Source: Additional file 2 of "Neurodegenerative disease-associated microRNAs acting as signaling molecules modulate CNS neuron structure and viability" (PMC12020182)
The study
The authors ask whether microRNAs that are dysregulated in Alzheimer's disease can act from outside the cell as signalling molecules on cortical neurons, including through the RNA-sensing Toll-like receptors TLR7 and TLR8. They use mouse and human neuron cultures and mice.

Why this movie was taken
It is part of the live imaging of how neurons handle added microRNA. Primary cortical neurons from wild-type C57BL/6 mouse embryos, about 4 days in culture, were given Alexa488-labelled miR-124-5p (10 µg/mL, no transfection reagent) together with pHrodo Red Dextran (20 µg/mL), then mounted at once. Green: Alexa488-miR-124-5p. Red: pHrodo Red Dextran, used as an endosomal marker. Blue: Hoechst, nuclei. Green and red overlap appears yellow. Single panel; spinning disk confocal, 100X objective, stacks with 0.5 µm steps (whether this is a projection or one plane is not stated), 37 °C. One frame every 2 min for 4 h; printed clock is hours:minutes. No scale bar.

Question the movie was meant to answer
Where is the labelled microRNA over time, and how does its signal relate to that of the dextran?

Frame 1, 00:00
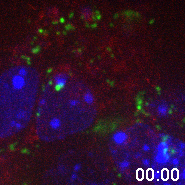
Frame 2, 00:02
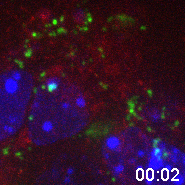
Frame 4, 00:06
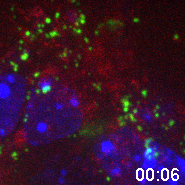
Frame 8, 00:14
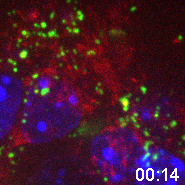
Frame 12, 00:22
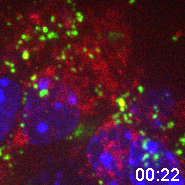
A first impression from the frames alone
A branched RNA cluster condenses into one lasting dextran-rich body with a late dextran fringe. Frames: a loose branched RNA group gains a dextran-rich core by 00:14 to 00:22, draws in nearby spots by about 01:10, sheds or retracts prongs and stays intensely positive to 04:00. In late frames parts of its edge look richer in dextran than RNA, while most other dextran has faded. Inference: it could be a site where RNA endosomes cluster and mature, a surface aggregate being internalised in bulk, or debris binding both labels. It may hold a large share of the overlapping signal, so one structure could dominate a field-wide co-localisation score.

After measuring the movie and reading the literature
RNA clump gains dextran; "condensing" largely unproven
One clump of added RNA beside a neuron's nucleus gains and keeps an acid-sensitive dextran signal for four hours, but of five nearby spots counted only two may have joined it, while three faded without approaching as that part of the cell seemed to leave the imaged depth.

The tests that would settle what this body is, a pH block, an outside quencher, a lysosome marker and a z-stack, are not in the material. What follows is what the pixels allow.

One body persists for all 121 frames. It carries RNA and no detectable dextran at the start; red rises from about 8 to 12 min and nears saturation. Green light leaking into red does not explain it: bright green spots start with a red-to-green ratio of zero, 0 of 13 exceed 0.3 at frame 3, and 13 of 13 do at the end. One comparable body appears in the one other RNA movie and none in the one dye-only control.

The condensation is only partly supported. Satellite RNA signal is steady for an hour, then falls by more than 90% between frames 35 and 47. Of five near spots followed, two ended on the body, by docking or because the tracker jumped to it, and three faded without coming closer. Prongs do touch the body at frames 35 to 37, so minor docking is about even odds.

I favour a depth change as the main cause of the loss (65%). In the same period most chromocentres dim, some nearly to nothing, while one in the lower-right nucleus stays saturated and sharpens. Several measurements weaken this. Nuclei and spots dim without broadening; sharpness divided by brightness drops only from 0.072 to 0.056; the 0.94 correlation with sharpness is mostly shared trend, 0.51 when differenced; and most far RNA spots stay bright, so the change would have to be local or tilted.

The fringe is real but under a pixel: the red edge moves from slightly inside the green edge to slightly outside it. On a clipped object a slow rise of red over green does this without a separate dextran layer.

The scoring warning is fair for this video: the body's surroundings hold 22 to 46% of overlap signal, and removing them lowers late correlation from 0.62 to 0.52. These are clipped display values, not the authors' data.

I also asked whether RNA-carrying spots keep dextran longer. They did here (10 of 11 against 22 of 46) but not in the second RNA movie (2 of 5 against 27 of 72), so I do not claim it.

The paper shows this field in Fig. 2e and reports endosomal co-localisation; the passages read do not discuss the body, and the supplement does not cover live uptake. Free uptake into lysosomes and endosome-lysosome fusion are known. An acidic endolysosomal body is likely (60%); a surface aggregate stays open (35%).

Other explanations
1. True clustering and fusion. For: 2 of 5 near spots end on the body; prongs touch it at frames 35-37; area grows 56 to 96 px. Against: 3 of 5 fade without approaching; area later falls to 76 px; a clipped object looks larger as it brightens. As the main process 25%; as a minor contribution about 50%.
2. Surface aggregate or debris binding both labels. For: RNA clump present at 00:00; in the miR-92a movie a very large edge aggregate also turns yellow early and the compact body gains red within minutes. Against: red absent at first and gradual here; pHrodo is weak at neutral pH (established knowledge). 35%. The deciding tests (outside quencher, bafilomycin) are not in the material.
3. Bleed-through of Alexa488 into red. Against: R/G 0.00 at start, 0 of 13 spots above 0.3 at frame 3. Under 5%.
4. Fixed channel misregistration as the fringe. Against: offset changes with time and differs between two bodies. Alone 10%.
5. Real dextran-rich edge domain. Under one pixel on a saturated body. 10%.
6. Satellite loss by local bleaching or RNA clearance. For: spots dim without broadening. Against: most far spots stay bright. 10%.

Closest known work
Nearest: PMC12020182 (source, opened), same field and labels in Fig. 2e; it does not single out the body.
PMC8610720 (opened in part): naked Alexa568 ASO in fibroblasts, about 95% in lysosomes at 24 h. Same: free uptake ending in lysosomes. Differs: endpoint, fibroblasts, ASO, LysoTracker.
PMC6511877 (opened in part): free-uptake ASOs reach LAMP-1 compartments, within 30 min in some lines. Differs: cancer lines, fixed cells.
PMC5026700 (opened in part): live endosome-lysosome kissing and fusion with dextran; tubules that retract or break off. Differs: no RNA, not neurons.
PMC12849500 (opened in part): same method, miR-29a-5p in microglia, 4 h endpoint.
PMC8475950 (opened in part): let-7b and UNC93B1 in neurons; no such body in passages read.
PMC8186482, PMC11498936: abstract openings only.
Left as new: only the time course of one RNA-rich body per RNA movie and the caution about its weight in a co-localisation score.

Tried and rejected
Bleed-through. Repeated or spliced frames: no zero or abrupt frame difference. Fixed channel shift as sole cause of fringe. Longer dextran retention in RNA spots: not repeated in the second RNA movie. Focus blur shown by widening of spots or chromocentres: tested and not found; they dim instead. Raw satellite-sharpness correlation: discounted as shared trend. Mass balance of merging: impossible, body is clipped. Field-wide bleaching as sole cause: far green signal falls only 165.8 to 147.2 thousand units over frames 35-49 while satellites lose over 90%. Cannot be run: bafilomycin, outside quencher, LAMP1 or membrane marker, z-stack.

